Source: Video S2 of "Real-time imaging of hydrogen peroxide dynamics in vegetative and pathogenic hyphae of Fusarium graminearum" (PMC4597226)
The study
The authors express HyPer-2, a genetically encoded hydrogen peroxide (H2O2) sensor, in the cytosol of the plant-pathogenic fungus Fusarium graminearum (strain PH1) and image it during stress, growth and infection.

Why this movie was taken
To follow the sensor during tip growth of a vegetative hypha in a flow chamber on agar, by confocal microscopy; no treatment is mentioned. Top panel: transmitted-light-type grey image with red overlay; the red is probably histone H1-mCherry in nuclei, a marker the paper describes for its nuclear division imaging, but this video's caption does not name it. Bottom panel: false-colour HyPer-2 ratio (emission excited at 488 nm over 405 nm); a higher ratio means a more oxidised sensor, i.e. more H2O2. No colour key or scale bar is shown. The clock, read as h:min:s, runs from 00:00:00 to 00:28:45 over 70 frames, about 25 s apart (the methods text says 30 s). The caption is printed below the panels.

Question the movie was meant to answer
How is the H2O2 signal distributed along a hypha during tip growth, and does it change over time?

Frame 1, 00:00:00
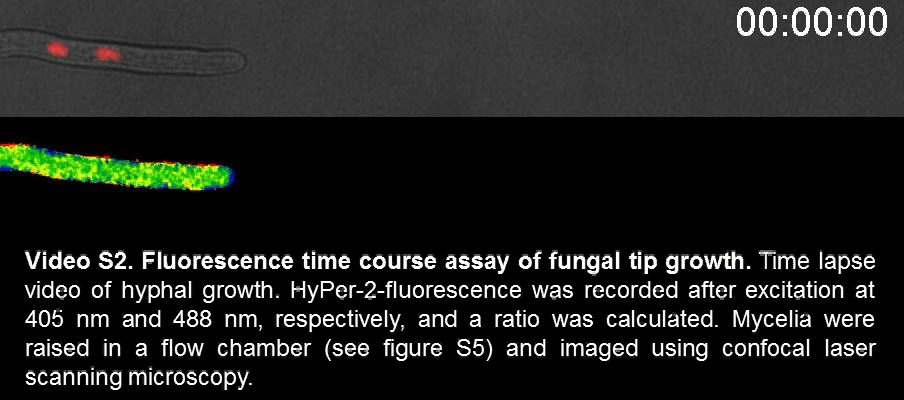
A Fusarium graminearum hypha is a walled, multinucleate tube that lengthens only at its apex. In filamentous fungi generally, motors carry secretory vesicles along the cytoskeleton to an apical cluster, the Spitzenkörper, where they fuse and add membrane and wall-building enzymes, while turgor stretches the soft new wall. NADPH oxidases and mitochondria can generate H2O2, and catalases and peroxidases remove it, so the cytosolic level reflects a balance. HyPer-2 joins the H2O2-sensing domain of bacterial OxyR to a circularly permuted fluorescent protein; H2O2 forms a disulfide that raises the 488/405 ratio, although alkaline pH does so too. The experiment asks whether the growing apex maintains its own H2O2 level, as a steady gradient or pulses.

At the start the hypha has the smooth, tapered dome of a polarised tip, though one frame cannot show growth. Two nuclei, probably marked by H1-mCherry, sit several hyphal widths behind the apex, leaving a nucleus-free apical zone. The HyPer-2 ratio is intermediate and finely mottled along the visible length, with no clear tip-to-base gradient. The mottling is probably noise, and the extreme values along the margins, including the low rim at the apex, probably reflect weak signal or misaligned exposures rather than local H2O2.

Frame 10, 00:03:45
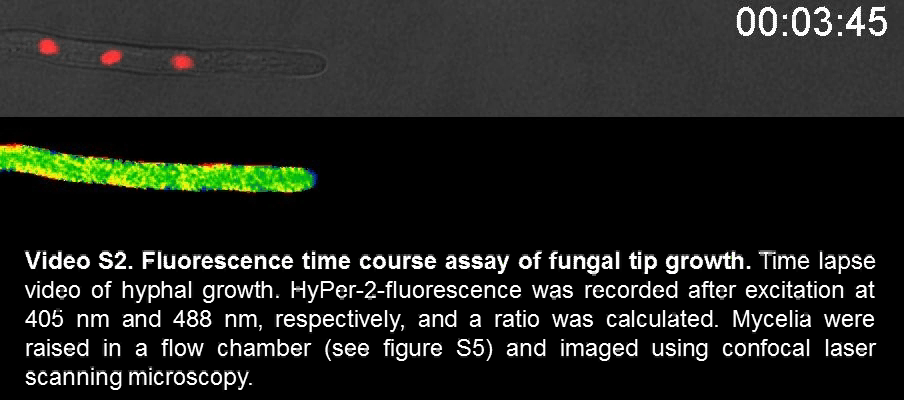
The hypha is now clearly growing by polarised tip extension: its apex advances about three hyphal widths in under four minutes, at a fairly steady pace, while keeping the same blunt dome. Vesicle delivery and turgor-driven wall expansion therefore seem balanced, although neither is visible here.

The nuclei travel forward with the apex. A third enters from behind within the first minute, and the leading nucleus keeps nearly the same distance from the tip, so the apical zone stays nucleus-free. In other filamentous fungi, microtubule motors and bulk cytoplasmic flow carry nuclei this way; these images cannot separate the two.

HyPer-2 remains at an intermediate ratio as cytoplasm fills the new tube, with no pulse. Averaged over these frames, however, the first two or three widths behind the apex read slightly lower than the tube farther back. The step is smaller than the mottling and shows only on averaging; a less oxidised tip, more acidic cytosol or an apex slightly out of focus could each produce it. The low rim follows the apex, as expected if the tip advances slightly between the two excitations, though a thin apical reduction cannot be excluded.

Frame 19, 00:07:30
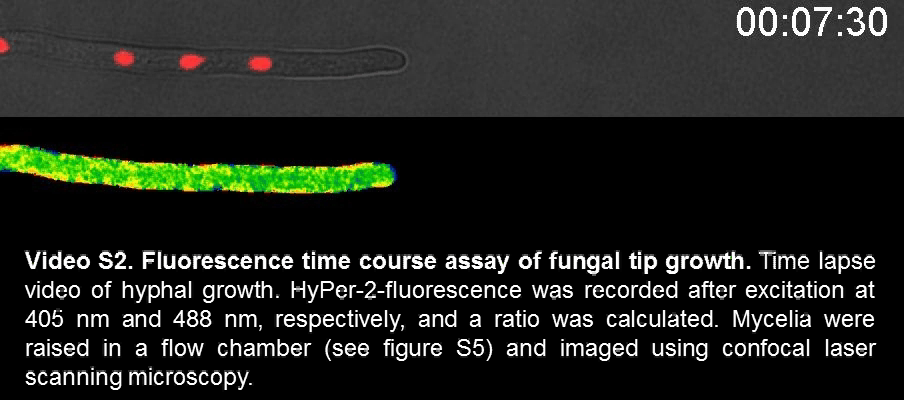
The hypha keeps extending at an almost constant rate, adding about three more widths in 3 min 45 s, but its growth axis shifts. From about 00:05:00 the apex veers gently to one side while remaining a narrow dome, and from about 00:07:05 it starts to swing back. Vesicle delivery has probably moved slightly off-centre, as happens when the Spitzenkörper shifts in other fungi, although uneven contact with the agar could also deflect the tip.

The nuclei keep pace, and a fourth enters from behind. They do not move in lockstep: the leader first pulls ahead of the second nucleus, which then closes the gap, and by the end the second nucleus tapers toward the tip. This suggests that motors pull on individual nuclei, since uniform bulk flow alone would preserve their spacing.

HyPer-2 stays at an intermediate ratio through the bend, with no pulse. Averaged over the interval, the older tube again reads slightly higher than the front few widths, and the lower zone moves forward with the tip. The difference is smaller than the mottling and could reflect pH or focus, so it is a repeatable ratio trend rather than proof of an H2O2 gradient.

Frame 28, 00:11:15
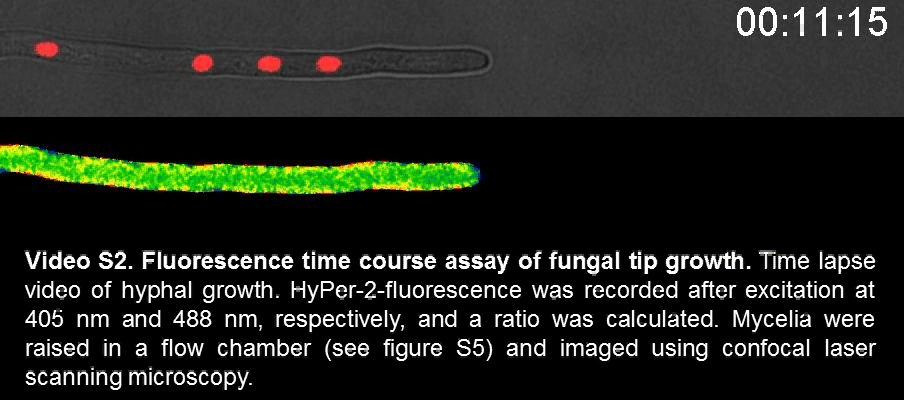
The hypha corrects its course and resumes straight growth, adding another three widths or so at the same pace. The earlier veer is left behind as a stationary shoulder while the apex, now on a slightly offset but nearly parallel axis, moves away. The wall there has evidently stopped yielding, so expansion is confined to the apex. In other fungi, cross-linking of chitin and glucans stiffens subapical wall. The Spitzenkörper has probably recentred, though it is not resolved.

The nuclei still advance unevenly. The leader tapers toward the tip at 00:08:20–00:08:45, then rounds up; by 00:10:00 the second nucleus has closed in on it with a brief faster run. The leader drops slightly farther behind the apex, and the fourth nucleus lags more. This strengthens the case for forces on individual nuclei, possibly from dynein on microtubules.

HyPer-2 stays intermediate throughout, so neither redirection nor recovery brings a resolvable H2O2 pulse. High values along the shoulder's margin probably reflect exposure misalignment.

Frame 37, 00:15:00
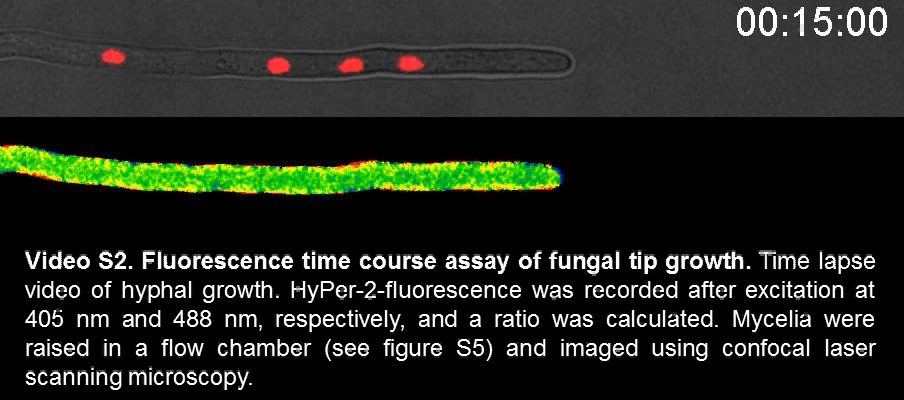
The hypha now grows nearly straight at the same steady pace, adding about three more widths; only from about 00:14:10 does its apex begin a faint swing toward the side opposite the first deflection. Its blunt apex keeps its shape, so wall delivery and yielding remain matched, while the old shoulder stays fixed as the nuclei move through it.

The leading nucleus ends the interval at almost the same distance from the apex, so the slight lag noted earlier does not build up. It gets there unevenly: at 00:13:45, as it passes the shoulder, it draws out to a point toward the tip and gains on the second nucleus, then is rounder by 00:14:10. The second nucleus closes the gap by 00:15:00, while the fourth drifts farther back. Pulling from the front, probably by microtubule motors, fits this stretch and recoil, although squeezing past the bend could also deform the nucleus.

HyPer-2 stays intermediate in old and new cytoplasm, with no pulse. On averaging, the front few widths still read slightly below the older tube, and this shallow low zone keeps its place behind the advancing apex; pH or focus could explain it as well as H2O2. The high margin remains at the shoulder, which favours a fixed edge artefact over a growth-linked H2O2 source.

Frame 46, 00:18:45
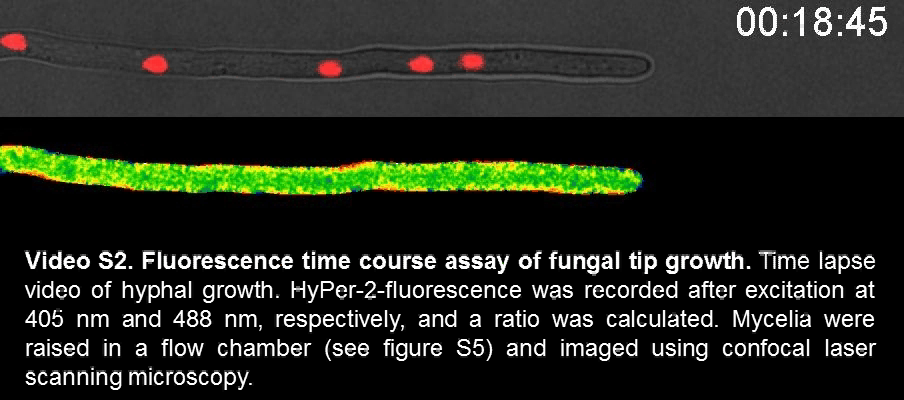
The hypha still extends at its steady pace, adding nearly three widths. Its apex completes a faint swing of a few degrees toward the side opposite the first deflection, mostly by about 00:16:15, and then runs almost straight. The course change costs no visible speed, so the growth machinery has probably only shifted slightly off-centre; contact with the agar remains an alternative.

The nuclei now lose ground to the tip. The leader draws to a point and briefly outpaces the apex by 00:15:50, then rounds up and slows to about two-thirds of the tip's speed, lengthening the nucleus-free zone by over half a width. The earlier view that its lag does not build up therefore held only for that interval. The second nucleus closes on it while pulling away from the third, and a fifth enters behind. Stretching during the fast run again favours intermittent motor pulling, here away from the old shoulder, which makes squeezing less likely.

HyPer-2 stays intermediate, and neither the turn nor the longer apical zone brings a pulse. From about 00:17:05 the average along the tube begins to creep up. Wall contrast recovers over the same minutes, so a focus shift may cause the rise as readily as oxidation.

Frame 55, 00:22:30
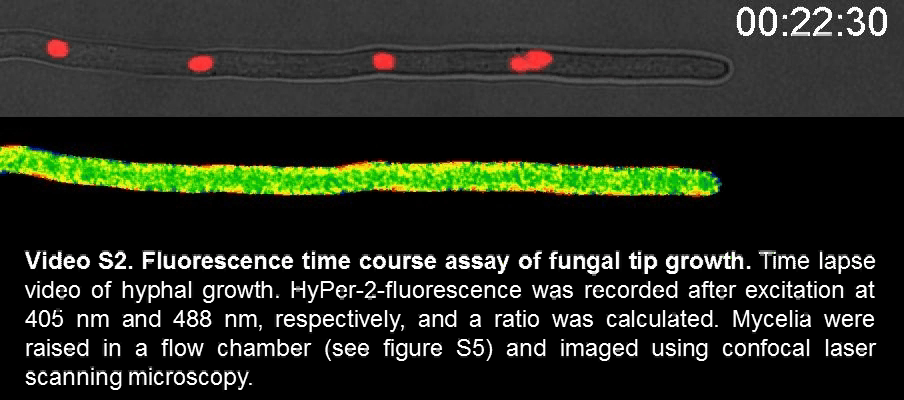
The hypha keeps its steady pace, adding nearly three more widths. It runs almost straight until about 00:20:50, then veers a few degrees further toward the side of its last turn. Its nuclei, meanwhile, are redistributing. The leader lags the apex until about 00:21:15, then advances slightly faster than the tip, so the nucleus-free zone ends only slightly longer than before.

The second nucleus makes the fastest run, mostly between 00:20:00 and 00:20:50, at nearly twice tip speed, and by 00:21:40 it touches or overlaps the leader. Two lobes remain distinguishable at 00:22:30, so nothing shows that they fused; they may simply lie side by side. This is two nuclei converging, not one dividing. Meanwhile the third to fifth nuclei move at only about half to two-thirds of the tip's speed, opening a wide gap behind the pair. A fast run beside slower neighbours again points to motors acting on single nuclei, probably on top of a slower shared drift.

HyPer-2 remains intermediate with no pulse and no tip focus. The slow upward creep of the whole tube continues and by 00:22:30 exceeds frame-to-frame variation. Because wall contrast keeps changing with it, focus, pH and H2O2 cannot be separated.

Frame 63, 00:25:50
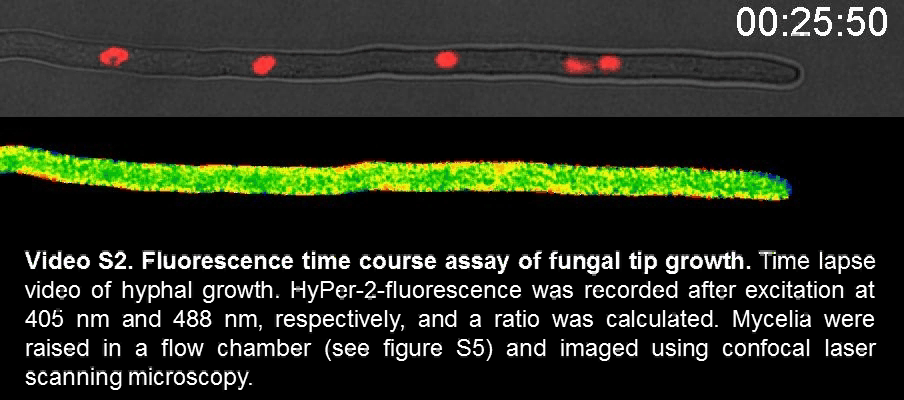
The fifth nucleus is probably entering division. It is round at 00:24:35, becomes lobed at 00:25:00, shows a dark cleft at 00:25:25 and opens into a notched arc by 00:25:50, almost halting as it does so. That sequence fits chromosomes condensing and starting to part, although no daughters are separate yet.

The two nuclei that had converged now separate as distinct bodies, so they had come to lie side by side and did not fuse. The leader draws to a point and runs slightly faster than the tip until about 00:24:35 while its partner falls behind. The leader then becomes blunter and slows as the second nucleus makes a short catch-up run. This alternation fits intermittent motor pulling on each nucleus. The third and fourth nuclei speed up to about nine-tenths of tip speed, so the wide gap behind the pair stops growing. The second nucleus also becomes fainter and smeared, perhaps by moving out of focus.

The hypha adds about two and a half widths at its usual pace, curving slightly further toward the side of its latest turn. HyPer-2 shows no pulse at the fifth nucleus or the tip; its slow whole-tube rise levels off. The broader low rim on one apical flank probably reflects tip movement between excitations.

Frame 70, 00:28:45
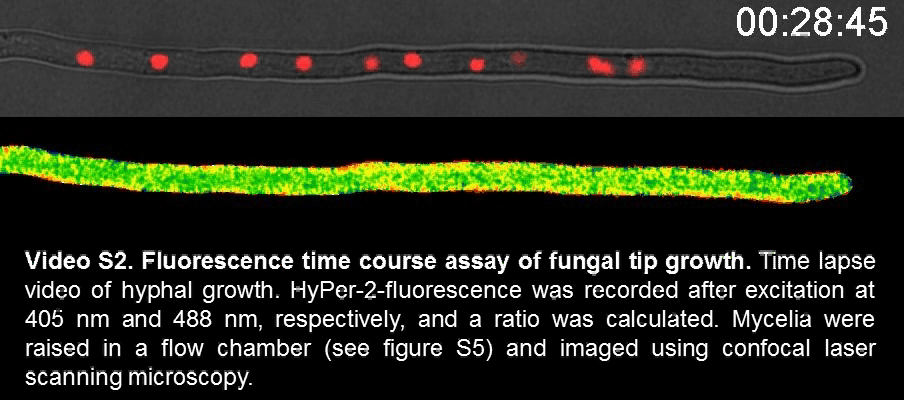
A wave of mitosis sweeps from the older tube toward the apex. The fifth nucleus separates into two by 00:26:15, the fourth by 00:27:05 and the third by 00:28:20; the second is elongated and lobed at the end, perhaps dividing next. Small, daughter-sized nuclei also enter from behind from 00:26:15, so the wave probably began farther back, out of view. It passes at roughly six to seven widths per minute, about eight times tip speed and faster than any nucleus sustains. This order suggests a cytoplasmic cell-cycle signal spreading between nuclei; Aspergillus nidulans shows such parasynchronous division (PMC7600787).

Daughters of the fourth and fifth run forward at about three times tip speed, too fast for growth-driven flow alone, probably on rebuilt microtubules. The rear daughter of the fifth first pauses for about 50 s, then runs equally fast. The front pair instead slows to less than half of tip speed, perhaps as microtubules reorganise for mitosis, lengthening the nucleus-free zone by over one width.

The tip grows about two widths at its usual pace and, from about 00:26:15, bends back. HyPer-2 shows no resolvable pulse as the nuclei divide. The slightly lower apical reading and the marginal whole-tube rise persist, but pH or focus could cause them.

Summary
The hypha grows only at its apex, where vesicle delivery and turgor extend soft wall while older wall stays fixed. From 00:00:00 to 00:28:45 the tip advances about 22 hyphal widths at a nearly constant pace. It veers from about 00:05:00, swings back from 00:07:05 leaving a stationary shoulder, drifts a few degrees the other way in steps from 00:14:10, and bends back from 00:26:15. Nuclei, probably marked by H1-mCherry, follow in uneven individual runs, suggesting motor pulling on top of a slower shared drift. The two leading nuclei converge by 00:21:40 and later separate without fusing. The fifth nucleus changes shape from 00:25:00, and mitosis then spreads tipward: daughters separate by 00:26:15 (fifth), 00:27:05 (fourth) and 00:28:20 (third); the second is lobed at the end. Daughters run forward quickly while the front pair slows. The cytosolic HyPer-2 ratio stays intermediate, without pulses, suggesting that H2O2 production and removal remain roughly balanced.

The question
The movie answers partly. No H2O2 pulse accompanies growth, turning or mitosis at this sampling. The ratio is nearly but not perfectly uniform: averaged over frames, the first two or three widths read slightly lower than the older tube, in almost every frame, and this shallow low zone travels with the tip from the first minutes onward. The step is about half the size of the mottling, so single frames such as 00:15:00 barely show it. The average along the tube also sinks slightly until about 00:12:30–00:17:00 and then rises until the end. Wall contrast falls and recovers over nearly the same period, so focus is a serious alternative. The sensor can report large changes: in the same study's H2O2-treated germlings the 488/405 ratio roughly doubles. Without a colour key, raw channels or a pH control, the apical step could reflect less H2O2, a more acidic tip or optics; whether fungal tips hold a pH gradient differs between studies (PMC10128062). Small, brief or membrane-confined H2O2 changes remain open.

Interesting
1. Mitosis travels from older nuclei toward the tip at six to seven widths per minute, faster than any nucleus sustains. A spreading cytoplasmic cell-cycle signal could order it; graded nuclear age is an alternative. The order is certain for three nuclei, the mechanism is not. The study's nuclear-division video shows the same divisions stamped at 30 s per frame instead of 25 s, so absolute rates are uncertain by about a fifth. Image longer hyphae with spindle and cyclin reporters, and test whether laser ablation of cytoplasm between nuclei stops the wave.

2. Nuclei stretch toward the tip, run and round up, and new daughters reach about three times tip speed. This suggests motors acting on single nuclei; I am fairly confident that flow alone is insufficient. Depolymerise microtubules or disable dynein while tracking nuclei and cytoplasmic particles.

3. The nucleus-free apical zone lengthens from about four and a half to nearly eight widths while tip speed holds. Extension may therefore tolerate variable nuclear distance over minutes, using stored transcripts and vesicle transport. The lengthening is clear; the independence is moderately supported by one hypha. Vary nuclear position with motor mutants or optical trapping and measure tip speed.

